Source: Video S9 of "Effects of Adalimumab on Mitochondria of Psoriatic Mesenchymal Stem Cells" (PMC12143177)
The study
The authors isolate mesenchymal stem cells from the skin of psoriasis patients and healthy controls, treat patient cells with adalimumab (an antibody that blocks TNF-alpha), and examine mitochondrial form and function with and without hydrogen peroxide or LPS.

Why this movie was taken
It is one of a set of live recordings comparing control, psoriatic and adalimumab-treated psoriatic cells under stress. Here, psoriatic cells given adalimumab (10 µg/mL, 72 h) are exposed to 200 µM hydrogen peroxide, stated as 1 h; the exact moment of addition is not given. Single panel, 60X holotomography: grey level reports refractive index, brighter being higher, with no fluorescent marker shown. Mitochondria carry a cherry label seen only in a companion movie. Each frame is a maximum-intensity z-projection, every 2 min, 0 to 76 min. Scale bar 10 µm.

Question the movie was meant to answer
Do the structure and contents of adalimumab-treated psoriatic cells change during hydrogen peroxide exposure, and if so how and when?

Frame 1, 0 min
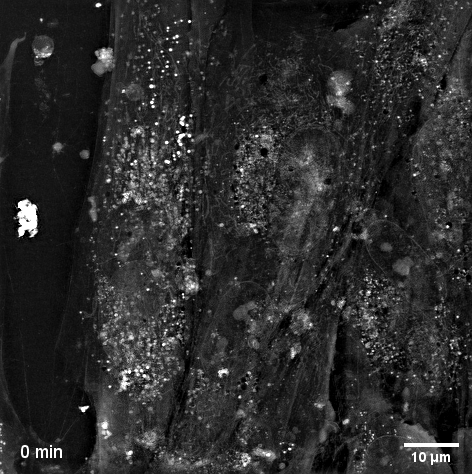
These are skin mesenchymal stem cells from a psoriasis patient, adherent stromal cells that pull on their substrate through actin bundles and move organelles along microtubules. Their mitochondria normally form a network that fuses, divides and supplies ATP, while lipid droplets store fatty acids and lysosomes degrade worn-out material. TNF-alpha signalling can raise mitochondrial oxidant production, so three days of adalimumab may have eased that load. Hydrogen peroxide now tests the cells' reserve: it enters them readily, and if catalase, peroxiredoxins and glutathione cannot clear it, it oxidises proteins and lipids and can make mitochondria fragment and cells bleb or detach.

At the clock's start the cells are spread, elongated and closely apposed, with lengthwise fibres that are probably stress fibres, and smooth-edged nuclei are faintly outlined. Dense granules crowd around the nuclei; the brightest round ones are probably lipid droplets, the duller ones lysosomes or other vesicles. Fine curved threads beside the central nucleus are probably mitochondria, suggesting that at least part of the network is still filamentous. Small low-index vacuoles and rounded bodies at some cell borders could reflect earlier stress, culture age or debris, so they cannot yet be credited to peroxide. The very dense clump in the cell-free gap is probably extracellular debris.

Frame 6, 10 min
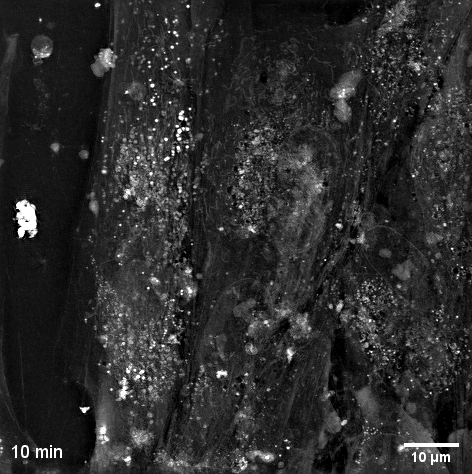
The cells are holding their architecture through the first ten minutes: they stay spread and apposed, with lengthwise fibres still in place, so neither general retraction nor widespread blebbing is visible. Either their peroxide defences are coping, or exposure is too recent for damage to show.

Traffic inside them continues. The central cell loses a low-index vacuole about 1.5 µm wide: it is sharp among the perinuclear granules at 0 and 2 min, reduced at 4 min and gone by 6 min. Collapse, fusion, budding into smaller vesicles or cover by moving granules could each explain this. A second vacuole higher in the same cell stays as it was, so a focus change is unlikely. In the gap-bordering cell the probable lipid droplets keep their file while duller granules jostle. Curved threads persist in the central cell; the companion cherry recording of this field shows them to be mitochondria, with no wholesale fragmentation yet.

At the upper border of the central cell, a lobed body repeatedly changes shape and ends elongated, with a separate lower lobe. It may be a bleb or a shed cell fragment; without a pre-exposure recording, peroxide cannot be named as the cause.

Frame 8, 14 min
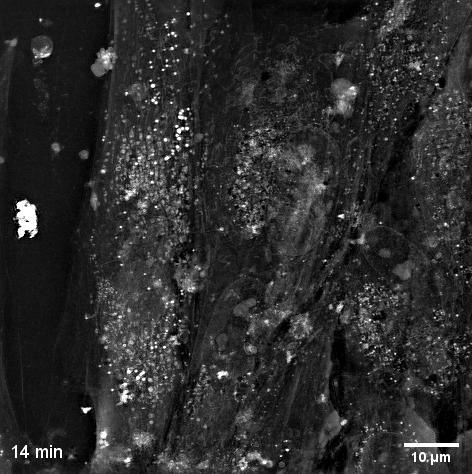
The adalimumab-treated cells are still holding their structure at 14 minutes: they remain spread and in contact, their lengthwise fibres persist, and the central nucleus keeps its smooth outline. The mitochondria of the central cell remain as curved threads above and beside the granule cloud, in the companion cherry recording as well as here, so fission has not broken up the visible network, although its function cannot be read from refractive index.

The active sites are at the cell borders. A granule-filled body lying on the border between the gap-bordering cell and the lower central cell loosens: compact at 10 minutes, it spreads across the cleft and its granules separate by 14 minutes. It could be a bleb filling with cytoplasm, or a shed cell fragment losing its hold. The lobed body over the central cell tilts, then becomes more compact with a rounded upper lobe, without steadily growing, which fits either a loosely tethered fragment or a motile bleb. A pale body near the lower-right cell border shrinks to a small dense remnant by 12 minutes and is gone by 14, perhaps by retracting or drifting away. None of these changes spreads to the cells as a whole.

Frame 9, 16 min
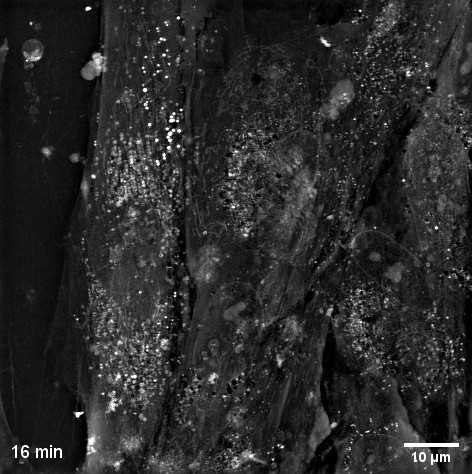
The cells were probably disturbed from outside between 14 and 16 minutes, and this may be when peroxide was added. All of them shift together by about 1.7 µm in one step, the dense clump beside them vanishes, and the granule-filled body on the border of the gap-bordering cell is carried about 5 µm further, onto the lower central cell. Fluid flow would move loose material much more than attached cells in this way, and 60 minutes of recording remain, matching the stated exposure. The study's adalimumab-plus-LPS recording also has a single step at 16 minutes, with 120 minutes left for its stated 2 h. If that step marks addition, the first 14 minutes are a pre-peroxide baseline, not cells coping with oxidant.

The cells stay attached and elongated, but the clefts beside the gap-bordering cell and among the right-hand cells look wider and darker than at 14 minutes. Slight contraction, a tug from the flow or a changed focal plane could each do this. Low-index vacuoles in the lower central cell look larger and more distinct, but focus could explain that too, so swelling is unproven. Mitochondria around the central nucleus remain long and curved, with no evident fragmentation.

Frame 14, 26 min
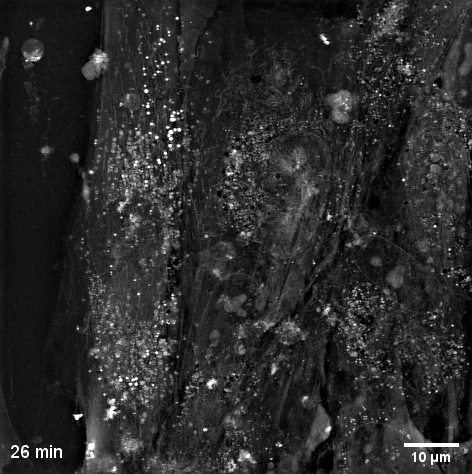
The cells settle after the disturbance rather than collapsing. The cleft beside the gap-bordering cell closes most of the way by 18 minutes, so its widening was brief, and the cleft between the lower right-hand cells narrows more slowly. The cleft between the central and right-hand cells stays somewhat wider than before the shift. Fast recovery suits a mechanical jolt or momentary refocusing better than oxidant-driven contraction, while the slower closing may be respreading margins. Cell shape and lengthwise fibres persist.

The granule-filled body that reached the lower central cell stays there and flattens or spreads, its dense granules still recognisable, so it was displaced rather than dissolved. In the same cell, the large low-index vacuoles persist to 22 minutes, then mostly shrink or disappear by 26 minutes. Fusion, emptying or movement out of focus could explain this, but it argues against progressive vacuolar swelling. Below the central nucleus, a lobed body inside another nuclear outline, probably a nucleolus, changes contour; nuclear rotation could produce the same view.

Mitochondria above the central nucleus include curved threads, so wholesale fragmentation is not evident. The border body over the central cell is lobed again by 18 minutes.

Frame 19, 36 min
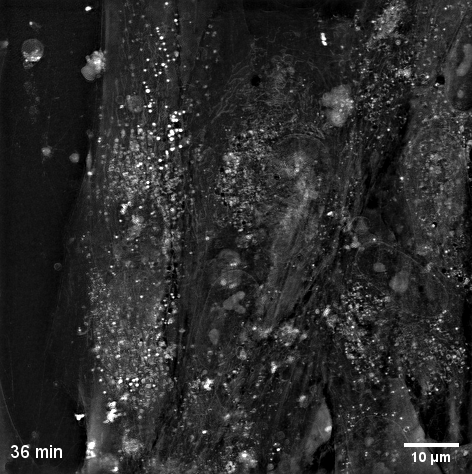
The cells are holding a steady state rather than entering oxidant collapse: over these ten minutes they stay attached, spread and fibre-rich, with no spreading retraction or blebbing. If peroxide arrived near 16 minutes, about 20 minutes of exposure has caused no gross structural failure, though subtler oxidation would be invisible here. Mitochondria above the central nucleus still include long curved threads, arguing against wholesale fission, and the gap-bordering cell keeps its file of probable lipid droplets.

The body displaced onto the lower central cell becomes more compact, as a pale cap with dense granules beneath it, and its granules move about 2 µm further over that cell's nucleus. It may be a shed fragment settling on the cell surface, or cytoplasm of a bleb; the projection hides whether it lies above or inside the cell.

In the right-hand cell, granules beside the nucleus rearrange within their cloud without dispersing, consistent with continuing transport and jostling. The probable nucleoli remain dense and the nuclear outlines smooth; the lobed nucleolus changes contour in both directions, so rotation or focus explains it better than lasting disruption. The border body over the central cell keeps extending and losing lobes in place, as it did from the start, so it does not implicate peroxide.

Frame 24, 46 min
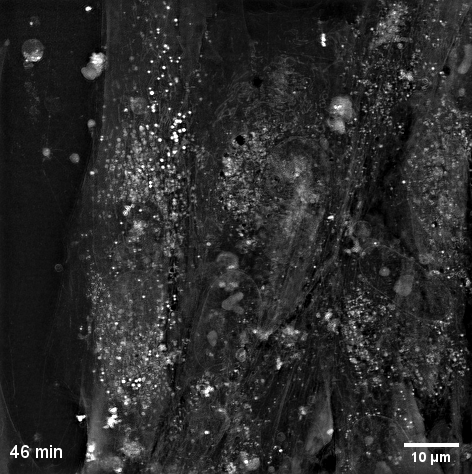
The central cell forms or exposes a new low-index vacuole while the cells otherwise keep their structure. The vacuole appears at the upper edge of its perinuclear granule cloud between 36 and 38 minutes, already about 1.8 µm wide, then shrinks slightly to about 1.6 µm by 46 minutes. Such a sudden start followed by slow shrinkage suits arrival of a macropinosome, or fusion of smaller endocytic or lysosomal compartments, followed by loss of fluid; macrophage macropinosomes shrink as sodium and chloride leave them and water follows (PMC9203271). Overlying granules moving aside could also unmask an existing vacuole, because the projection hides low-index spaces beneath dense material. A vacuole was lost from this same cloud within the first six minutes, so such turnover is not new, and one vacuole does not show general swelling or peroxide damage.

Mitochondria above the nucleus remain curved threads, so wholesale fragmentation is still absent. In the lower right-hand nucleus, the larger probable nucleolus becomes more elongated and angular, through rotation or real reshaping. The border body changes lobes and ends more compact, again without steady growth. The cells stay attached and fibre-rich.

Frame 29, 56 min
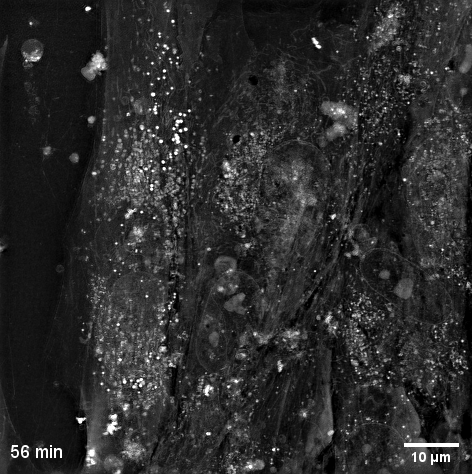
The cells stay attached and spread through 56 minutes, and their mitochondria are still long. At the upper edge of the central cell, branched curved threads become easier to trace from about 52 minutes and run out past the denser perinuclear mesh. The companion cherry recording of the same field already shows a branched mitochondrion there at 36 minutes, so clearer visibility, not new outgrowth, probably explains most of the change. Wholesale fission is not visible; membrane potential and ATP output cannot be judged.

The central vacuole keeps shrinking, from about 1.6 to 1.3 µm across, which fits an endocytic compartment losing fluid and is the opposite of swelling.

The probable nucleolus in the lower central cell broadens from an elongated, two-lobed body into a notched wedge, while the surrounding outlines stay smooth. Rotation or slow fusion of liquid-like nucleolar lobes could do this; nucleolar stress is possible but unproven. Two nuclear outlines overlap here, probably stacked nuclei or one folded nucleus.

The cleft along the lower gap-bordering cell darkens modestly, which could mean slight contraction or a focus shift. The border body splits into broader lobes, continuing its earlier behaviour.

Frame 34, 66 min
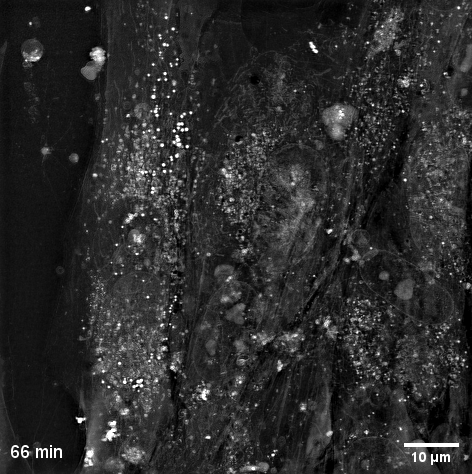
The cells remain attached and fibre-rich through 66 minutes, with no general blebbing or collapse. The cleft between the central and right-hand cells keeps much the same dark area as at 56 minutes, so there is no sign that their margins are pulling apart.

Above the central nucleus the mitochondria still include curved threads, but the longer outer branches are harder to follow and several pieces look short. The companion cherry recording shows long and branched mitochondria here at 60 to 68 minutes, so threads leaving the focal plane explain this better than wholesale fission; limited fission remains possible.

The central vacuole continues its slow decline, from about 1.3 to 1.1 µm across, again the opposite of progressive swelling.

The border body gathers its lobes into a broad cap above a smaller lobe, with dense granules inside, so it is still deforming rather than disintegrating. Loose bodies appear briefly in the cell-free gap between 60 and 64 minutes while the cells do not jump, so a drifting particle alone is weak evidence for peroxide addition; the shift of all the cells at 16 minutes is the more telling sign.

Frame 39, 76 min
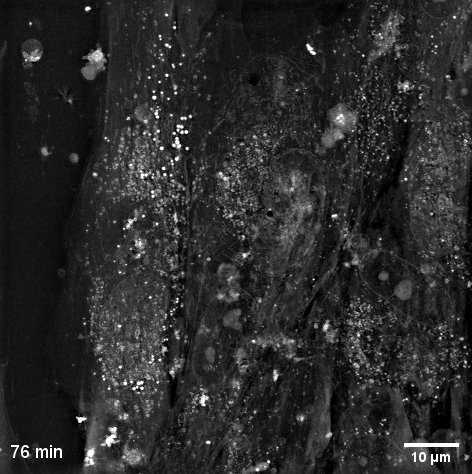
The central cell forms or exposes another low-index vacuole, this time between its granule cloud and the nucleus. It appears between 66 and 68 minutes at about 1.2 µm across, then shrinks slightly to about 1.0 µm, while the vacuole that arose at 38 minutes dwindles until it is barely distinguishable from the dark spaces between granules. The two therefore follow the same course, a sudden start and a slow decline, which suggests endocytic or lysosomal compartments that form or fuse and then lose fluid, rather than cell-wide swelling; unmasking remains possible.

Mitochondria above the nucleus again include traceable curved threads at 76 minutes, and the companion cherry recording still shows an interconnected network with many threads. The larger probable nucleolus in the lower right-hand nucleus is rounder again, so its earlier angular shape was not progressive. The border body extends a lower lobe that swings from side to side, fitting bleb-like activity or a tethered fragment.

The cells finish attached and fibre-rich. Their gross structure therefore withstands the recorded exposure, but without a certain addition time or a matched control in the same field, this movie cannot credit adalimumab or show preserved mitochondrial function.

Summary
These skin stromal cells hold their shape through adhesion and actin tension, while microtubule transport and membrane traffic keep their organelles moving. Hydrogen peroxide would challenge this system by oxidising proteins, lipids and mitochondria. From 0 to 14 min the cells stay spread, although one vacuole in the central cell disappears within 6 min. Between 14 and 16 min all cells shift together by about 1.7 µm, a dense neighbouring clump vanishes, and a granule-filled body is carried about 5 µm from a cell border onto the lower central cell. Fluid flow during peroxide addition is the likeliest cause, since 60 min of recording remain, but this is inferred. Some clefts widen at 16 min; the one beside the gap-bordering cell mostly recloses by 18 min, while others change more slowly. New low-index vacuoles appear in the central cell at 38 and 68 min, each suddenly, and then shrink. Curved threads, which the companion cherry recording of this field shows to be mitochondria, remain visible at 76 min. The cells finish attached and fibre-rich.

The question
The movie answers this partly. Gross structure holds: cells stay spread and attached throughout, with no general blebbing or collapse. Contents change locally: vacuoles come and go before as well as after 16 min, large ones in the lower central cell mostly fade by 26 min, and granules rearrange throughout. The companion cherry recording shows no wholesale mitochondrial fragmentation; the number of separate pieces rises modestly, but by an amount that depends on how faint threads are counted, so limited fission is unproven. In the study's recording of psoriatic cells without adalimumab, margins draw back and a cleft between cells opens between about 38 and 76 min of peroxide recording, which does not happen here. That contrast fits protection, but it rests on one field each, and these cells are more tightly packed. The addition time is inferred and there is no peroxide-free control, so neither peroxide nor adalimumab can be named as the cause.

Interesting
First, the central cell's vacuoles start abruptly and shrink slowly: about 1.8 µm at 38 min, 1.3 µm at 56 min and almost gone at 76 min, with a second starting at 1.2 µm at 68 min. This resembles macropinosomes or fused endosomes losing fluid, as macrophage macropinosomes do when sodium and chloride leave them (PMC9203271). Confidence is moderate; unmasking is possible. Dextran uptake, LAMP1 labelling and a macropinocytosis inhibitor would test it.

Second, the rounded bodies over the lower central nucleus did not arise there: they trace back to a granule-filled body that loosened on the neighbouring border by 14 min, crossed by 16 min, and later became a cap with dense granules. The move is fairly certain; whether the body is a shed fragment, a bleb or settled debris is not. A membrane dye, annexin V and z-sections would separate these options.

Third, the lobed probable nucleolus in the lower central cell becomes a notched wedge by 56 min and a more compact wedge at 76 min. Its lobes may be fusing, as liquid-like nucleolar material can, or responding to stress; rotation could look similar. Confidence is low to moderate. Fibrillarin and nucleophosmin imaging in three dimensions, with and without peroxide, would test it.

